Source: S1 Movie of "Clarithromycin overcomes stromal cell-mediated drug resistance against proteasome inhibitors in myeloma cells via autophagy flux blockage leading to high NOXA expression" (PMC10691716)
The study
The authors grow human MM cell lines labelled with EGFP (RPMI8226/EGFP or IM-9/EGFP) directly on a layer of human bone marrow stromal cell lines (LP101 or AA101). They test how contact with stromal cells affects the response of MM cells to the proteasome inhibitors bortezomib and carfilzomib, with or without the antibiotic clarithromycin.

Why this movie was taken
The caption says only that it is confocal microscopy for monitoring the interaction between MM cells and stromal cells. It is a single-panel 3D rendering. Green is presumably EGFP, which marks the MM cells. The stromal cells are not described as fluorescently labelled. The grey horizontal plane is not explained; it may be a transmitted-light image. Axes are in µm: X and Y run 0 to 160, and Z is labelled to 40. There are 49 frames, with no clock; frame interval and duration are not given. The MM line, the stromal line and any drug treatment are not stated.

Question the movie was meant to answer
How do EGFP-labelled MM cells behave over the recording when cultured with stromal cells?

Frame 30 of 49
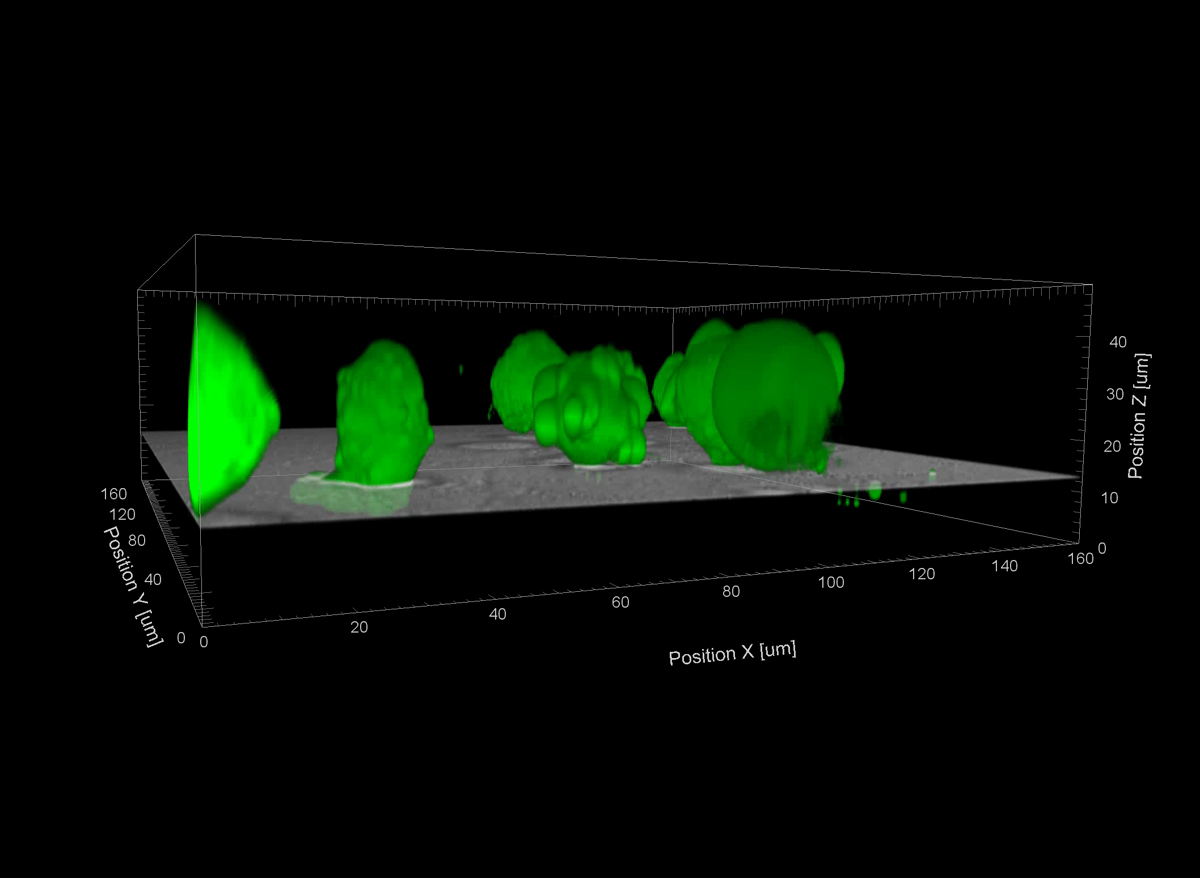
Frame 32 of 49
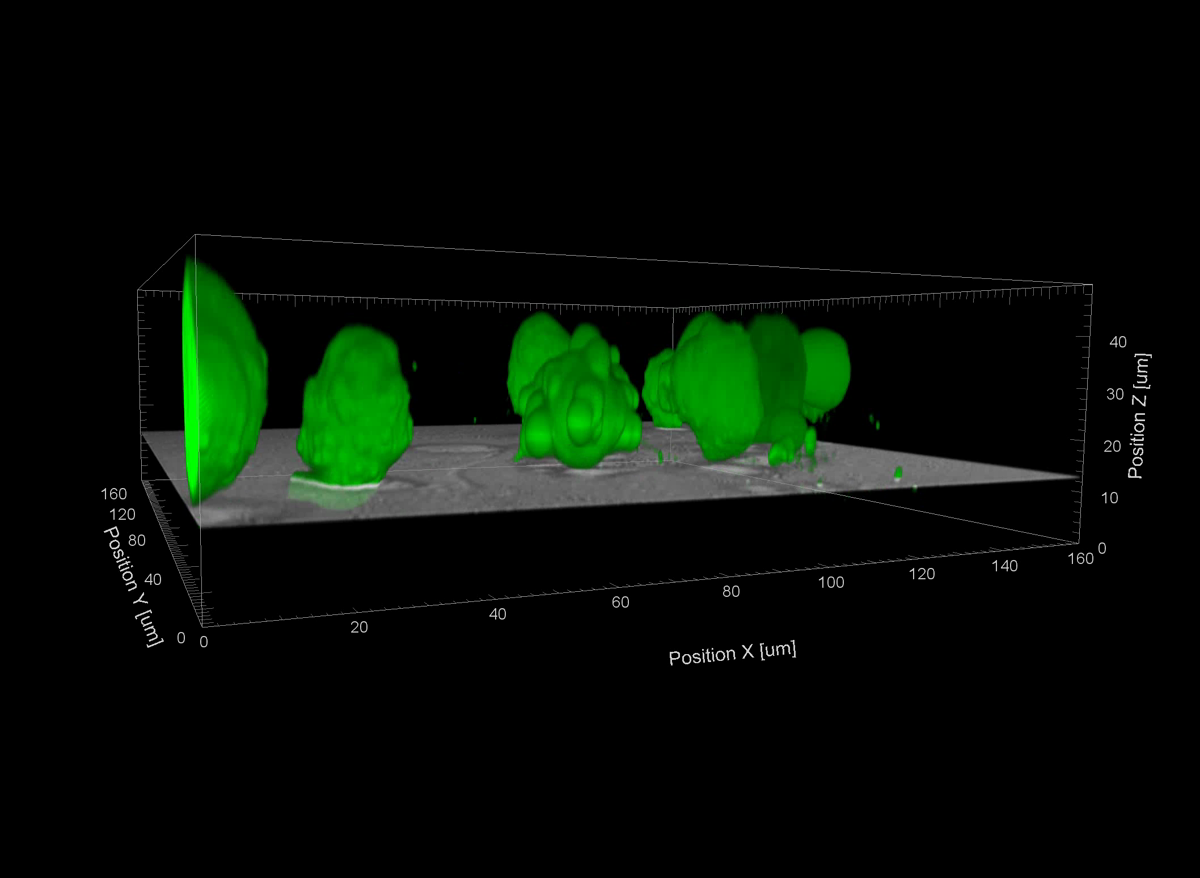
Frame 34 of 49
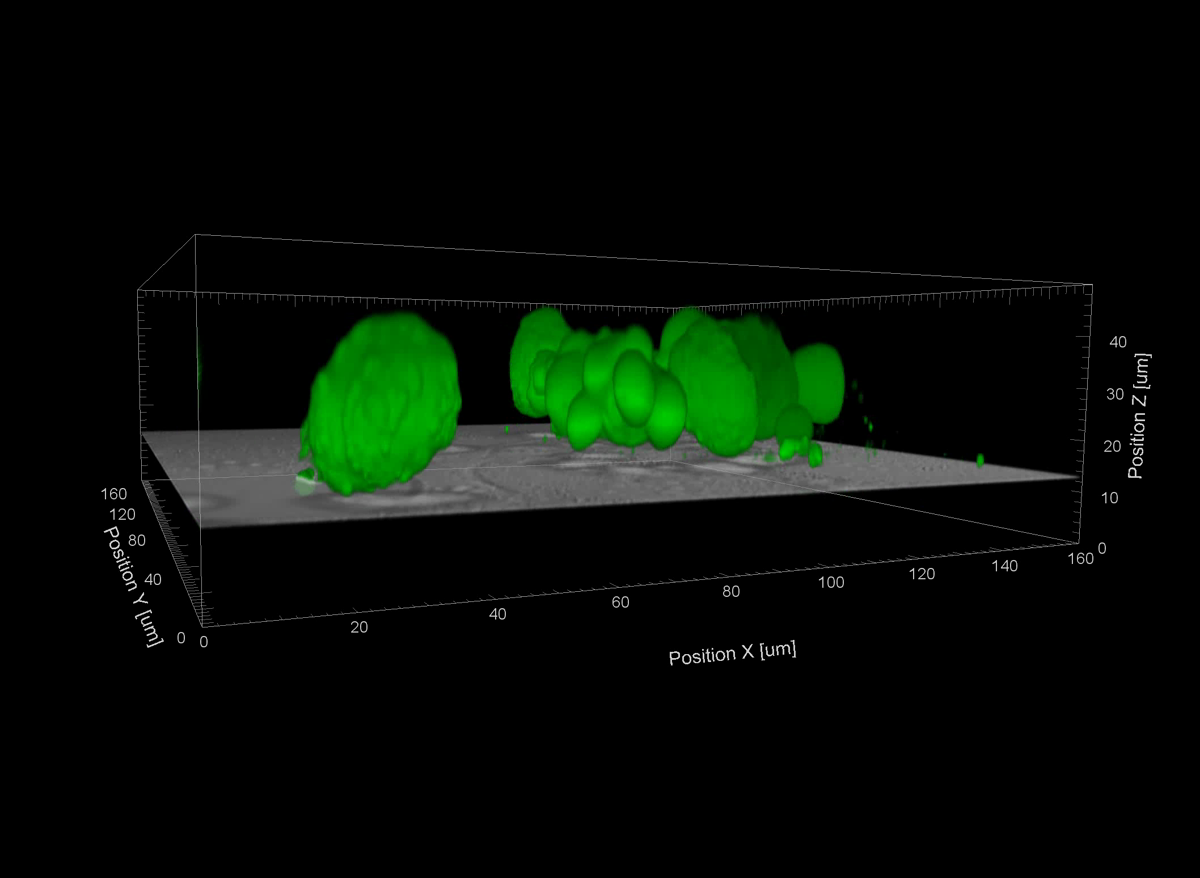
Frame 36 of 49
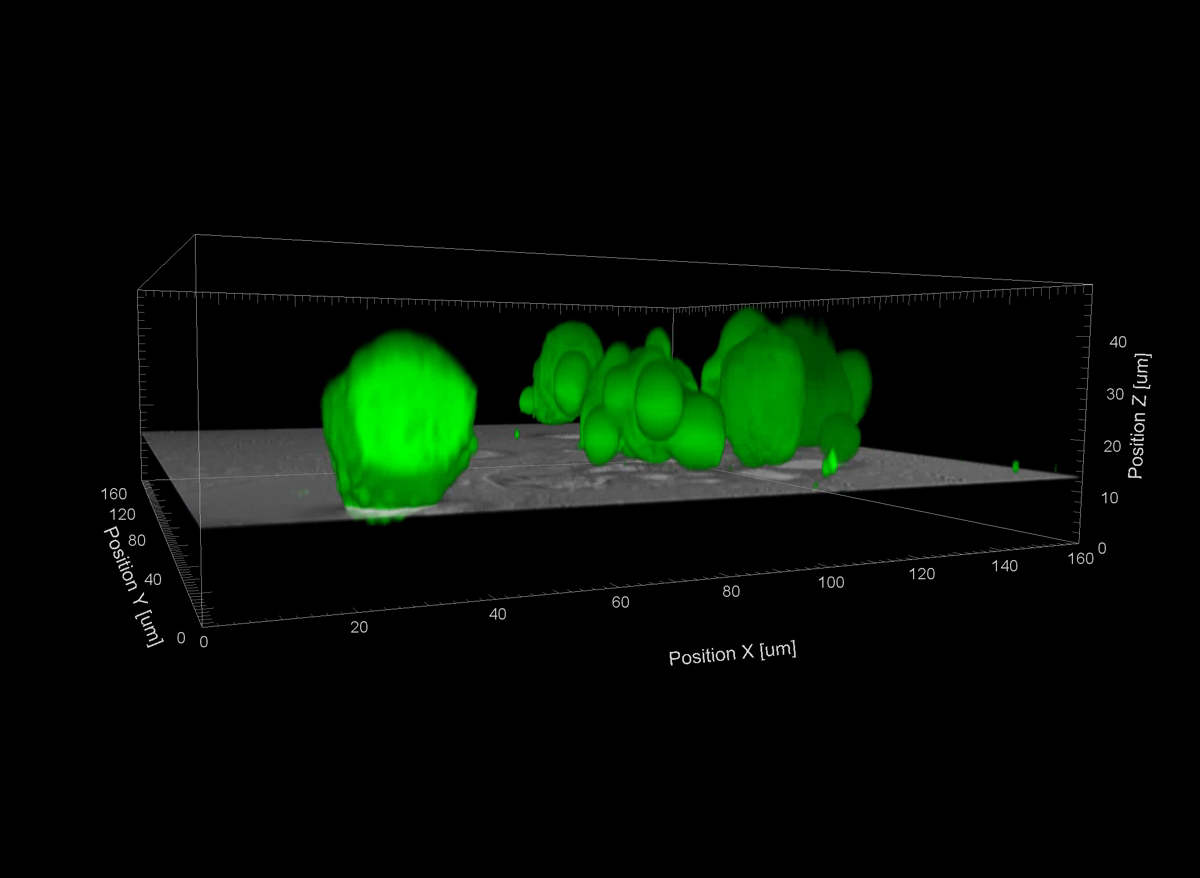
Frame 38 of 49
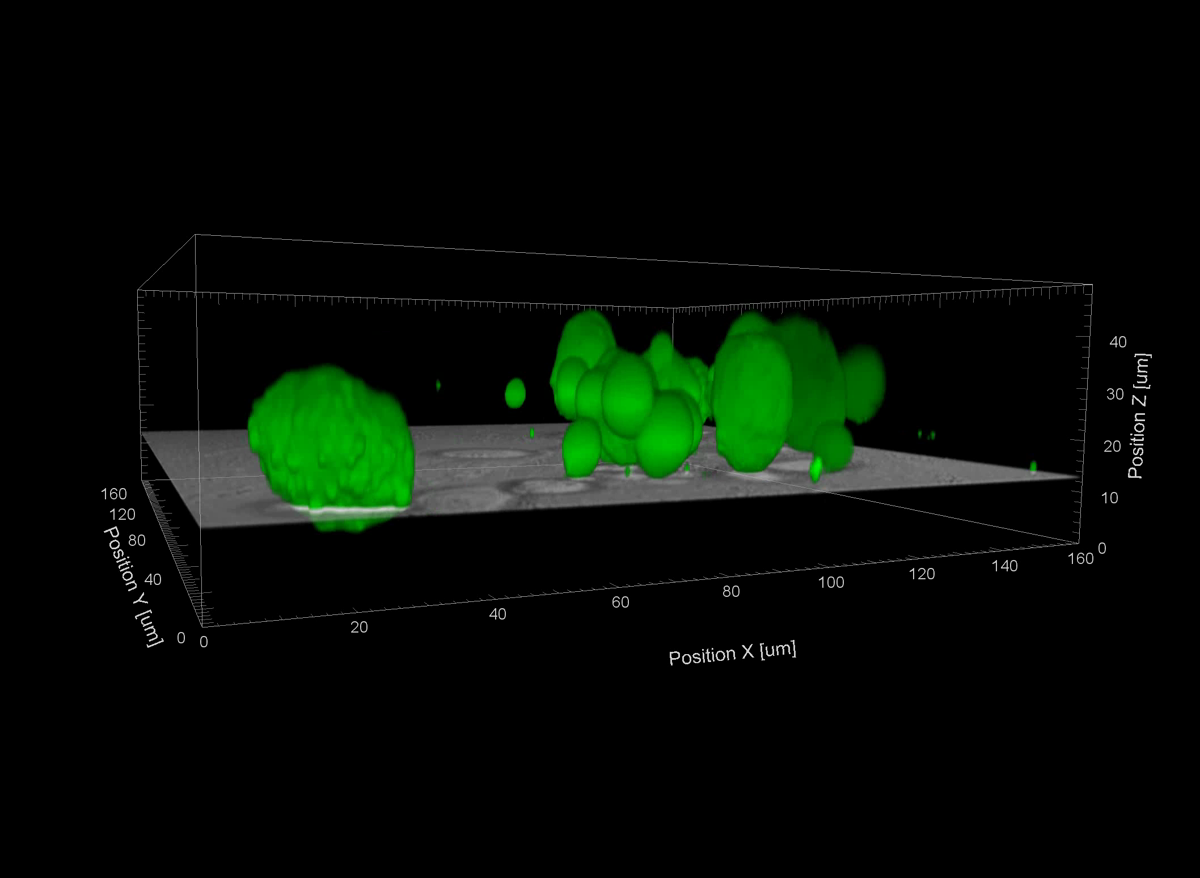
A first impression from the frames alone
The balloon may not have burst: the late dim neighbour could be the same swollen cell. The notes read the loss of the balloon between frames 31 and 32 as membrane rupture that uncovered a dim neighbour. In frames: the outer edge of the dim oval in frame 32 lies almost where the balloon's outer edge lay in frame 31. By frames 43-49 the dim cell is again broad, smooth and of similar apparent width to the balloon. A darker disc appears low on it in frames 44-47, and the balloon had a darker low patch in frames 25-31. The bright cell may simply have passed in front of the balloon, hiding most of it. Against this, a dim smooth cell was already present before the ballooning, and a small leftover sphere remained. Inference: if the balloon persisted, the movie shows long-lived sealed swelling and no lysis, which changes its main death reading.

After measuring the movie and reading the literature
The dim neighbour is probably not the balloon
In this 3D movie a hugely swollen myeloma cell is gone from one frame to the next, and the dim cell seen afterwards is probably a different, older neighbour, although a single viewpoint cannot prove it.

The test that would settle this, counting dim volumes in the raw stack at frame 31 and summing their EGFP, cannot be run on a single-view render. And in frame 31 itself the dim neighbour is not resolved beside the balloon. What follows concerns one balloon in one movie.

One RPMI8226/EGFP cell on LP101 stroma blebs at frame 21, swells into a smooth translucent balloon and is not recognisable from frame 32. The first reader asked whether the dim cell seen afterwards is that same balloon, partly hidden by a bright neighbour.

The resemblance is real. Outer edges nearly coincide between frames 31 and 32, and the late dim cell is as wide on screen as the balloon. A balloon-sized ellipse fits frames 32-33 as well as it fits the balloon itself, so shape cannot decide. Depth read from base positions is not independent of this and is set aside.

Three things still favour a different cell. A dim cell was there before ballooning, and it shows as a crescent outside the balloon clearly in 2 of 9 balloon frames (23, 28), weakly in 3 (26, 29, 30) and not in 4 (24, 25, 27, 31). The balloon's own top margin and another smooth cell do not produce such a crescent. Second, brightness: the balloon's upper part is above the dim cell's range in 8 of 8 frames, and level over its last three (medians 112, 111, 116), while the dim object reads 82 in frame 32, as the old dim cell does (80-87) in earlier frames. Third, the depth order reverses in a single step: the balloon covers the bright cell in frame 31, and the dim object lies behind it in 32.

A bright band seen through the balloon in frame 31 suggests that the bright cell was already there and was uncovered. This is weak: the band is clear in 4 of 8 frames, ends short of the later margin, and template matching did not show that the cell stayed still.

The late dark disc is, by eye, the small dim sphere that stood apart in frames 32-42.

I put the different-cell reading at 80% and a surviving balloon at 12%. Seen: the balloon's disappearance, the depth reversal, the brightness step. Untested: rupture, its cause, and whether the dim cell later swelled.

The paper shows no single-cell microscopy in Figs 1, 2, 4, 5 or S1-S2 Figs, and its supplement mentions only loose attachment. Ballooning myeloma cells are known, and so are persisting balloons when rupture is blocked. Nothing new is established.

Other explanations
1. Balloon persisted as the late dim cell (first reader), about 12%. For: nearly coincident outer edge; late width similar; balloon-sized axes fit frames 32-33 (rms 3.6, 2.7 px) as well as balloon controls (2.4-4.1 px); no resolved second dim object in frame 31. Against: one-frame reversal of depth order; brightness step of about 30 levels after three level frames; dim level equal to the old neighbour's; only one large dim object afterwards.
2. The balloon shrank or collapsed, leaving a small body, without full lysis: about 15%, and compatible with the dim cell being the old neighbour. For: a small dim sphere and fragments at the site from frame 32; blurred right margin in 31. Against: no intermediate size seen, though one frame interval could hide it.
3. Rendering or display change: under 3%. Frame difference at 31->32 is 1.53, inside the range 1.02-2.76; neighbouring cells keep their brightness.
4. The late dim cell swelled by itself after 32: undecided. Apparent width rises from about 70-76 to 108-128 px, but the frame 32-33 widths come from an unreliable fit and the base also moves nearer the viewer.

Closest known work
Nearest, opened: PMC7650714 (passages), drug-treated L363 myeloma cells ballooning in live imaging, with LDH release, read as pyroptosis. Same: ballooning myeloma cell. Differs: drug, line, no 3D.
PMC5216131 (opened, passages): time-lapse confocal of macrophages that bleb, then balloon, dependent on DFNA5/GSDME. Same: order of events. Differs: cell type, known trigger.
PMC9754625 (opened, passages): glycine or NINJ1 loss sustains ballooned, unruptured macrophages. This is the known form of the 'balloon persisted' reading. Differs: needs an intervention.
PMC12779560 (abstract passage only): SIGLEC12-deficient necroptotic cells balloon without rupture.
PMC12905583, PMC13526420 (titles and openings only): GSDME pyroptosis in myeloma.
Left as new: nothing established; only the setting (3D, myeloma on stroma, one cell).

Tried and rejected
Outline test: rejected as uninformative; free fits to partial outlines of the known balloon gave half-widths of 53-120 px, and several fits in a check diverged (balloon 27; dim 8, 10, 20, 34). Base-position depth: demoted, not independent of a shifted balloon. Bright-cell tracking: 32->33 (0,0) at r 0.90, but 31->32 weak and displaced, and phase correlation failed. See-through test: clear in 4 of 8 frames only. My first report cited the crescent from three frames and gave 88%; counting all nine balloon frames lowered this to 80%. Summed EGFP was not attempted on a shaded, occluding render. Frame interval unknown, so no rates.

